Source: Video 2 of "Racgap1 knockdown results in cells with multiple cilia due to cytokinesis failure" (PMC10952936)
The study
The authors re-analysed a whole-genome siRNA screen for genes that influence the number of primary cilia per cell. They followed up candidates, including Racgap1, a component of the centralspindlin complex, in cultured mouse mIMCD3 (kidney inner medullary collecting duct) and human hTERT-RPE1 cells.

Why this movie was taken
It belongs to a set of four live recordings following siRNA-treated mIMCD3 cells over time. The caption gives only the video number and the frames have no labels. The most likely match is cells stably expressing LifeAct-GFP, a reporter of F-actin, treated with Racgap1 siRNA. Both the reporter and the treatment are inferred; other videos use scrambled control siRNA or 5HT6-GFP, a ciliary membrane marker. It is a single greyscale widefield-type view, with brighter meaning more GFP. There is no separate nuclear marker. Imaging was on a Nikon Biostation at 37°C, with images collected every 5 min for 24 h; the interval between the 31 frames of this file is not stated. No clock or scale bar is shown.

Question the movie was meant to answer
How do the treated cells behave over time, including any that enter division, and what do their shape and contents look like afterwards?

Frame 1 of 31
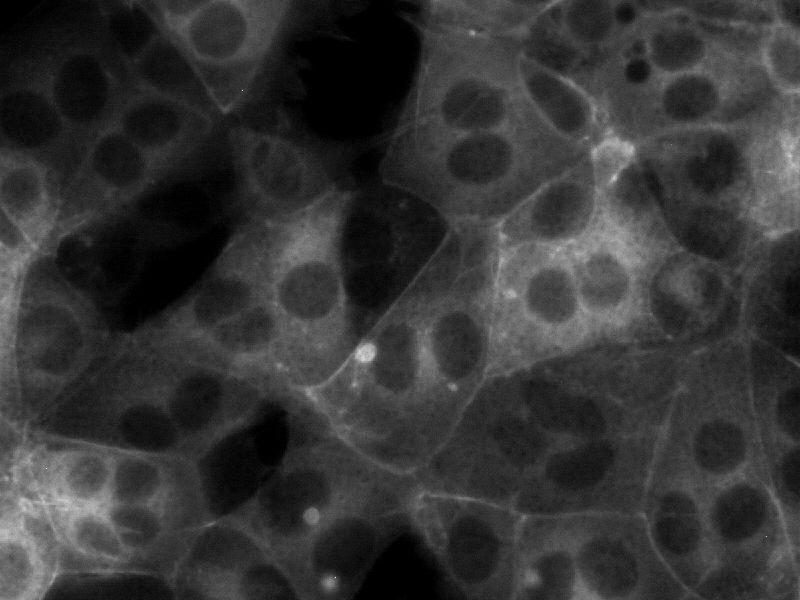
These are kidney collecting-duct epithelial cells in a nearly continuous sheet, and many already carry two nuclei, as if they had separated their chromosomes but not their cytoplasm. If the reporter is LifeAct-GFP, as inferred, it marks F-actin at the cell-cell borders, where thin bright lines outline the cells, over a diffuse cytoplasmic pool. Nuclei stand out as dim ovals because they hold less reporter. Expression varies from cell to cell, so the darkest areas may be weakly expressing cells as well as gaps.

In dividing animal cells generally, Racgap1 and the kinesin MKLP1 form centralspindlin, which bundles microtubules between the separating chromosomes. It helps Ect2 activate RhoA at the equator, where actin and myosin build the cleavage ring, and later supports the midbody. Without it, furrows fail or regress, leaving two nuclei in one cell.

Paired nuclei share one outline in several central and upper cells, and a cluster of about four nuclei at the lower left suggests repeated failure, although closely packed neighbours or fusion could look similar. If this is the Racgap1 knockdown, it has probably acted before filming. One rounded profile at the right, with hazy contents, may be preparing to divide, but no furrow is visible. The movie can test whether such cells complete division.

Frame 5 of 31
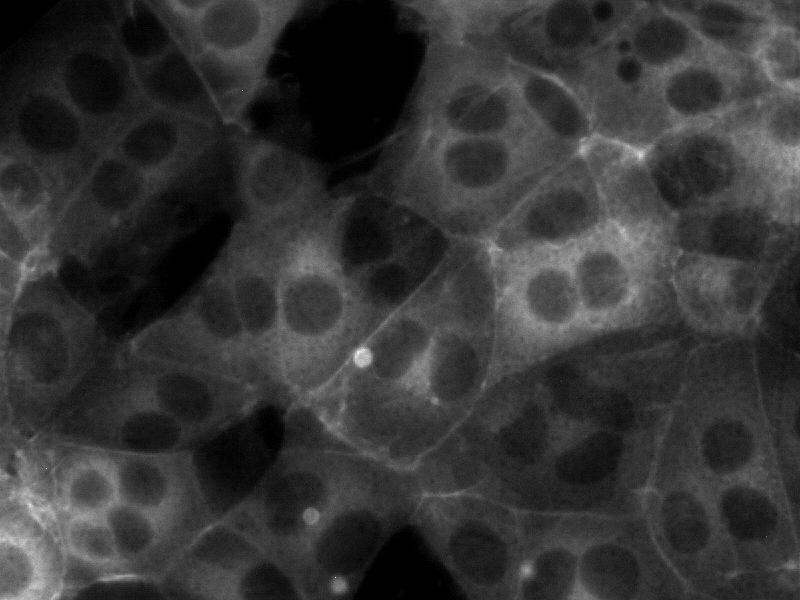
The sheet keeps rearranging its contacts, but no cell visibly cleaves. The rounded cell at the right loses its circular outline and, by this frame, is a polygon fitted between its neighbours, with brighter cytoplasm between two dim, poorly defined regions, possibly nuclei. It may have left mitosis without splitting, but I saw neither condensed chromosomes nor a furrow, so a binucleate interphase cell flattening into the sheet fits as well; my suggestion that it was about to divide is not supported.

The paired nuclei stay together within single outlines, and one pair left of centre swings from diagonal to side by side. The lower-left group still has four nuclei, now more distinct. This persistence strengthens the case for shared cytoplasm, though it cannot show how the nuclei arose.

At the upper-right junction, a compact bright patch opens into a thin edge between two bright vertices. If the reporter is LifeAct, cortical actin is being redistributed as the contact lengthens, probably through actomyosin tension, so the junctions still remodel.

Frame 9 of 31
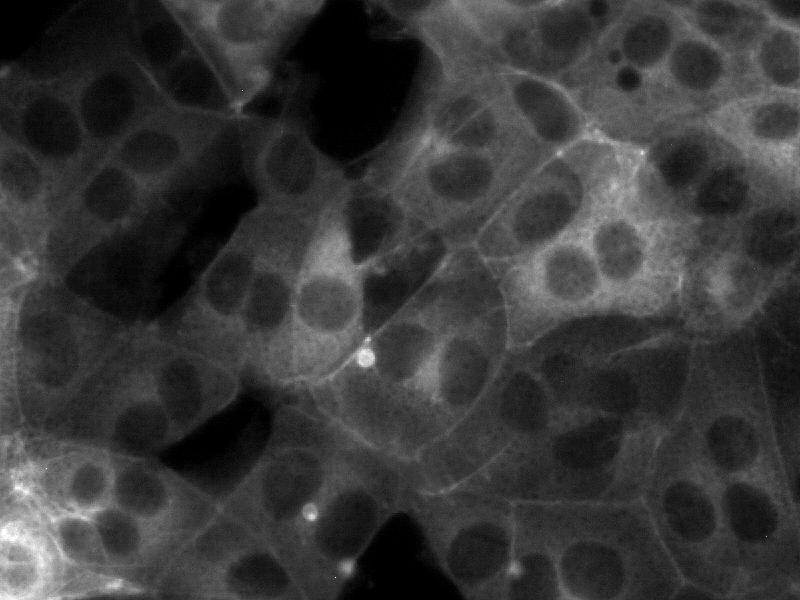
The multinucleate cells keep their nuclei together while the sheet goes on rearranging, and no cell rounds up or furrows. The bright pair right of centre moves as a unit inside one outline, the lower-left group still has four nuclei, and a cell at the lower right holds three, consistent with shared cytoplasm.

The dim central cell changes most. A thin line crosses between its two nuclei, then becomes a ragged edge with brighter cytoplasm above and a dark wedge below that still holds the lower nucleus. This is probably a neighbour's thin protrusion sliding over or under a binucleate cell; late separation seems less likely without a contracting furrow, and the persisting nucleus argues against an empty gap. Just to its right, the compact vertex opens into a short junction and the adjoining border bows outward, as expected if cortical tension is shifting.

At the upper right, one large mottled dark region resolves into two nuclei. Two were already distinct around frame 3 and overlapped at frame 5, so they have slid past each other and no nuclear division is needed to explain them.

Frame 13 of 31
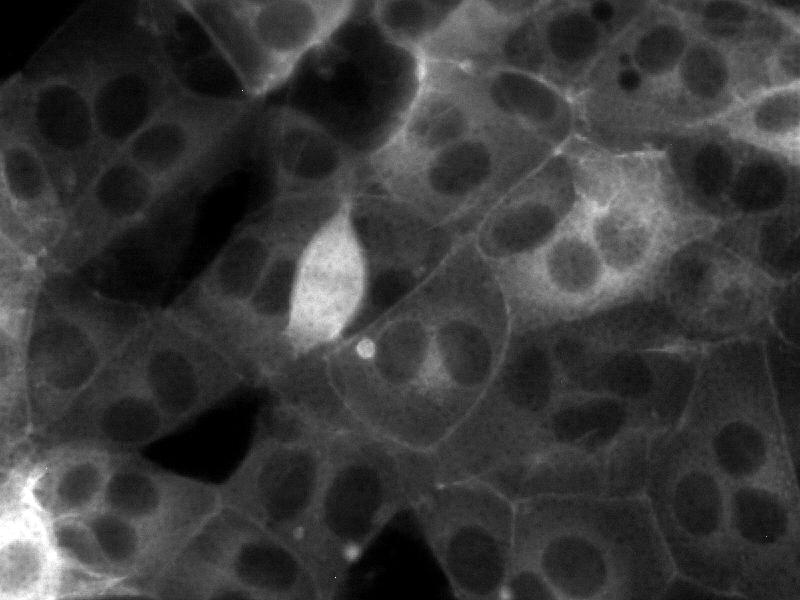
A single-nucleus cell near the centre has probably entered mitosis, the first good candidate in this movie. Its nucleus stays distinct through frame 11, then is gone by frame 12, with reporter filling the whole cell. Nuclear envelope breakdown would explain this, by letting the excluded reporter mix in. The cell also draws in its flanks and becomes a bright, tapered body still tethered at its ends. Cortical actomyosin probably drives this rounding, and the extra brightness is at least partly greater thickness in widefield. A faint darker band crosses its middle, perhaps aligned chromosomes, but I cannot confirm that. Contraction before death or extrusion remains possible. No furrow is visible yet, so Racgap1's step is still untested.

Beside it, a neighbour's cytoplasm spreads over the dim binucleate cell, hiding its upper nucleus by frame 13 while the lower one stays visible, which favours an advancing protrusion over retraction. Above, the neighbour beside the large gap forms a ragged edge, then a smooth bright rim, while dim cytoplasm fills much of the gap. The binucleate and four-nucleus cells remain undivided.

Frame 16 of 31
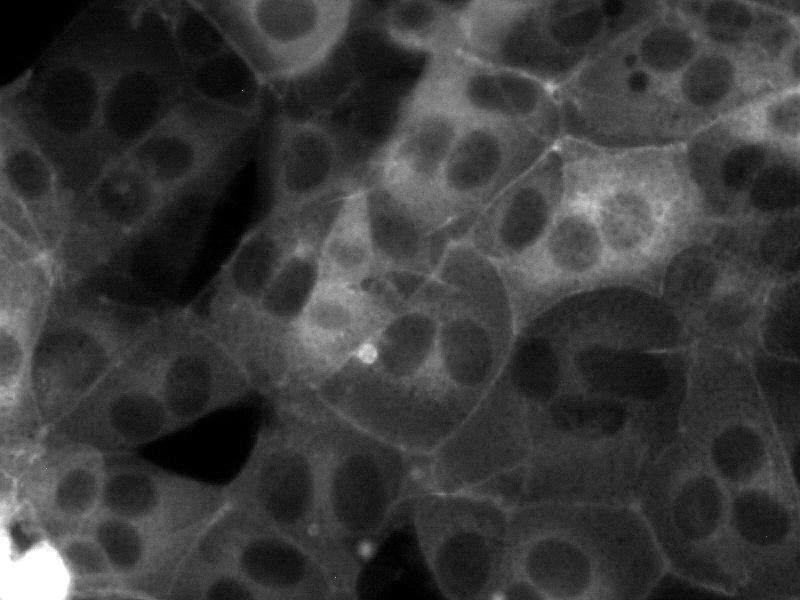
The central cell divides its chromosomes and cuts a deep furrow, but the furrow then appears to regress, leaving two nuclei in shared cytoplasm. Two faint bands flank a one-sided indentation at frame 14, supporting aligned then separating chromosomes and ruling against death or extrusion. By frame 15 the waist is narrow and intensely bright, as expected for a contracting actin ring if the reporter is LifeAct. At frame 16 the cell has flattened and dimmed, the bright waist is gone, each half holds a small re-formed nucleus, and bright cytoplasm runs between them with no visible boundary.

In a sibling movie of LifeAct-GFP cells, probably the control, a similar furrow leaves a bright spot at the waist for about five frames, then a lasting border. The equator here could still contract actin but kept neither. If this is the Racgap1 knockdown, residual protein may have started ingression but failed to anchor the membrane at the midbody; in worm embryos, a GAP-defective Racgap1 homologue lets furrows ingress almost fully, then regress [PMC4552957]. A thin hidden partition remains possible.

The very bright lower-left cell is also dividing. Its nuclear outline vanishes at frame 14 as it rounds and saturates, and at frame 16 a V-shaped cleft cuts into it, probably a cleavage furrow.

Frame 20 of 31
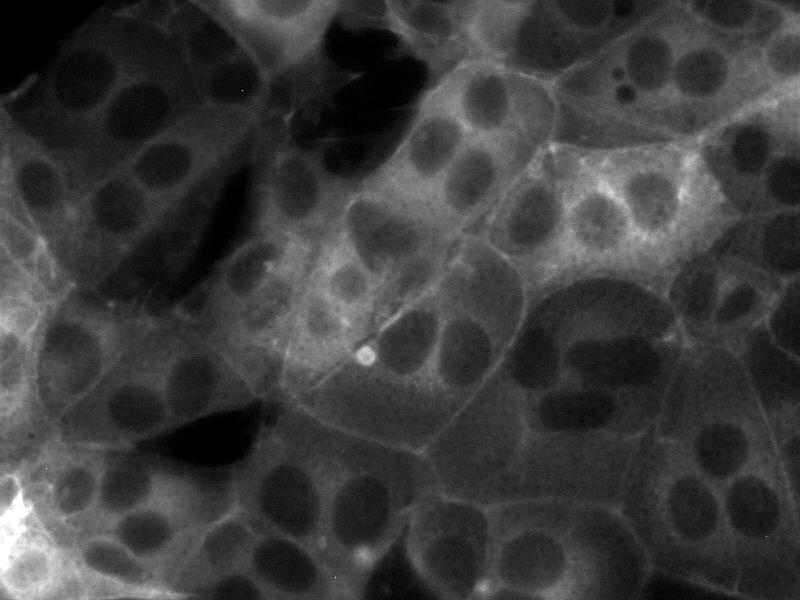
The daughter nuclei of the central division move closer together instead of parting, their centres ending about a third nearer than at frame 16, which strengthens the case that this cell has become binucleate. The cell stays flat and dim within the sheet. Reporter-rich patches flicker between the nuclei, but no steady border forms. Those patches could be furrow remnants or thick perinuclear cytoplasm. After failed cytokinesis, nuclei often come together because both centrosomes organise microtubules in one cytoplasm, and that is probably the cause here. A thin hidden partition remains possible.

The saturated lower-left cell is cut almost in two by dark clefts at frame 17, then its lobes flatten back against each other by frame 20. The lobe in view now holds one nucleus among bright streaks, fitting mitotic exit, but the other is partly out of view and too bright to read, so I cannot say whether this furrow held or regressed.

The formerly rounded cell at the right now shows two clear nuclei inside one outline, so its early haziness probably hid a binucleate cell. Beside the upper gap, dim cytoplasm withdraws, leaving scalloped edges and thin strands like retraction fibres. The bright neighbour shows three nuclei within one rim, and the four-nucleus group persists.

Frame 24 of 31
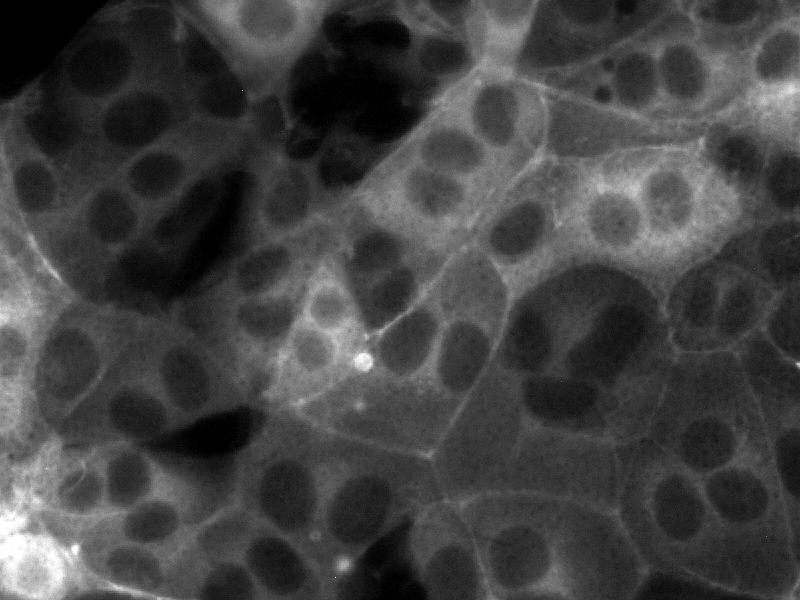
The cell that divided in the centre now looks like a settled binucleate cell. It draws in to a compact triangle with sharp borders, and its two small nuclei lie together in bright cytoplasm. The patches between the nuclei flicker and then fade without forming a border, so stable furrow regression is now more likely than a hidden partition. Neither nucleus shows renewed division.

Next to it, the dim cell emerges again with two nuclei. The second was only a haze under bright cytoplasm at frame 20, then becomes distinct by frame 24. Two nuclei lay in the same place before the overlap spread (frames 5 to 12), so the neighbours have probably slid off a cell that was binucleate all along.

In the bright three-nucleus cell, the lower two nuclei swing from diagonal to side by side, then to stacked, while the outline hardly changes. Free movement past one another supports a single cytoplasm; microtubule motors probably drive it. At the left, dim cytoplasm containing an oval nucleus extends into the dark wedge, so the sheet still remodels despite failed cytokinesis. In the lower-left cell that furrowed, a dark cleft reopens above the lobe with one nucleus from frame 22, so its halves may have stayed separate.

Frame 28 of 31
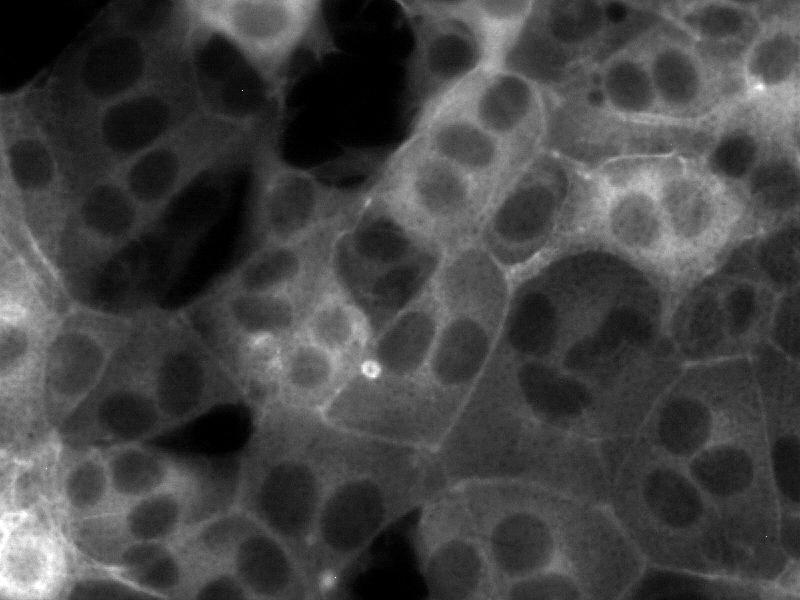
The newly binucleate cell stays undivided but becomes motile. It gives up its compact triangle between frames 25 and 27, draws its lower tip in, and pushes a bright, ruffled edge to the side by frame 28. If the reporter is LifeAct, this is probably branched-actin protrusion, so failed cytokinesis has not stopped the cell remodelling its cortex. Its two nuclei stay together, with no border between them.

The dim binucleate neighbour swells from a wedge into a rounded outline, probably as overlying cells slide away. Across the three-nucleus cell's border, an oval outline reappears around a single nucleus that had seemed to lie in the bright pair's cytoplasm. The same outline was visible around frames 8 to 16, so this is probably a separate cell covered and then uncovered, a warning that overlap can mimic multinucleation in widefield.

In the large dim cell, a neighbour's brighter, ragged edge slides over the flank of an elongated nucleus between frames 24 and 27, so the nucleus looks two-lobed. This is probably partial covering by a protrusion, because there is no rounding or furrow and the lobing appears exactly where the edge crosses.

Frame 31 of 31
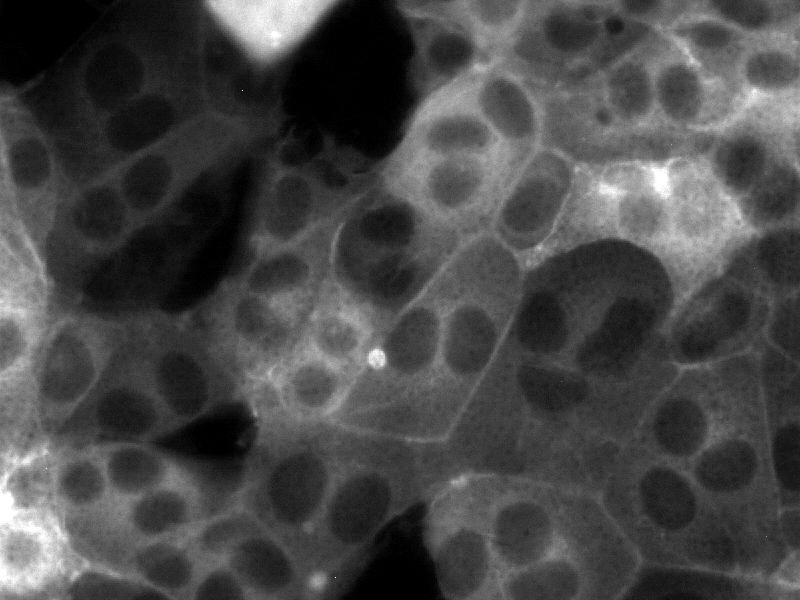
The failed division is not reversed before the movie ends: the newly binucleate cell spreads and dims into the sheet, its ruffle moving outward and flickering at the spreading edge, and its two nuclei stay close with no border between them. In the three-nucleus cell, the lower two nuclei overlap, swing diagonally, then stack again while the third stays put. This free circling again supports shared cytoplasm.

At the upper edge, a bright cell loses its dim nuclear oval by frame 29, then becomes compact and very bright. This repeats how the two earlier dividing cells looked at nuclear envelope breakdown, so it is probably mitotic rounding; contraction before death is less likely, and the cell is mostly out of view.

The bright binucleate cell gathers reporter in patches beside its upper border, probably local actin accumulation or thickening, without a furrow. In the large dim cell, the overlying edge loses its sharpness and the two-lobed profile returns to one elongated shape, as expected if a single nucleus had been partly covered.

Two cells were seen to furrow, but only the central one could be followed to its outcome. A sibling movie, probably the control, shows lasting separation, yet its treatment is not labelled, so the Racgap1 link remains inferred.

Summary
Epithelial cells finish division by constricting an actin ring, then stabilising the bridge between daughters until it is cut. In epithelia this happens while contacts with neighbours are maintained. Many cells here already hold paired, triple or quadruple nuclei at frame 1, and those followed mostly keep them together.

One central single-nucleus cell loses its nuclear outline by frame 12, shows probable separating chromosomes at frame 14 and has a deep furrow at frame 15. By frame 16 two nuclei lie in apparently continuous cytoplasm. They draw together by frame 20, sit in a compact cell at frame 24, and remain unseparated at frame 31 after the cell ruffles and spreads. It can therefore still contract and protrude, but probably could not stabilise its furrow.

A second cell, at the lower-left edge, loses its nuclear outline at frame 14 and is deeply cleft at frames 16–17. Its lobes press together by frame 20 and a cleft reopens from frame 22, so its outcome is unresolved. A third, at the upper edge, probably enters mitosis at frame 29. Around them, borders lengthen, edges advance and withdraw, and nuclei circle one another.

The frame interval is not given. A sibling movie with a clock runs at 9 min per frame; if this one matches, envelope breakdown to deep furrow took about 27 min and the movie spans about 4.5 h.

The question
Partly answered. The cells remain joined and motile, and many contain several nuclei (frames 1, 9 and 31). The one division followed through starts cytokinesis but apparently fails: frames 12–15 show mitosis and furrowing, frame 16 shows the furrow lost, and frames 20–31 show two nuclei without a stable border. Afterwards the cell flattens, contracts and spreads like its neighbours.

In a sibling movie labelled as LifeAct-GFP mIMCD3 cells, probably the control, a dividing cell reaches the furrow at the same pace in frames. It keeps a bright spot at the waist for about five frames, then a lasting border between its daughters. The difference therefore lies after ingression, not in its start. This fits loss of centralspindlin's anchoring of the membrane at the midbody [PMC4395295], perhaps with residual Racgap1; in worm embryos, a GAP-defective homologue gives furrows that ingress and then regress [PMC4552957]. The treatment of both movies is inferred, however, and there is no midbody or membrane marker here. Most multinucleate cells formed before filming, so their origin is unseen, and overlap in widefield can mimic shared cytoplasm.

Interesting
1. Nuclei reposition within the bright three-nucleus cell (frames 20–31) while its outline changes little. This could reflect microtubule motors acting on several centrosomes in one cytoplasm. Movement is clear; mechanism is a guess. Label nuclei, centrosomes and membrane, then inhibit dynein or depolymerise microtubules.

2. No cell that clearly had several nuclei at the start is seen completing another division, yet three- and four-nucleus cells exist. They could arise from repeated failed divisions followed by slowing of the cycle, or from fusion. Confidence is low because the movie probably covers only a few hours. Follow FUCCI-labelled cells for days, and mix two colours of cells to detect fusion.

3. The large dim cell at the right develops a smooth, domed border that bulges toward its bright neighbour (frames 9–31). This could reflect swelling, unequal cortical tension or overlap. The shape change is fairly certain, its cause is not. Confocal volume measurements and laser cuts at the border would separate these.

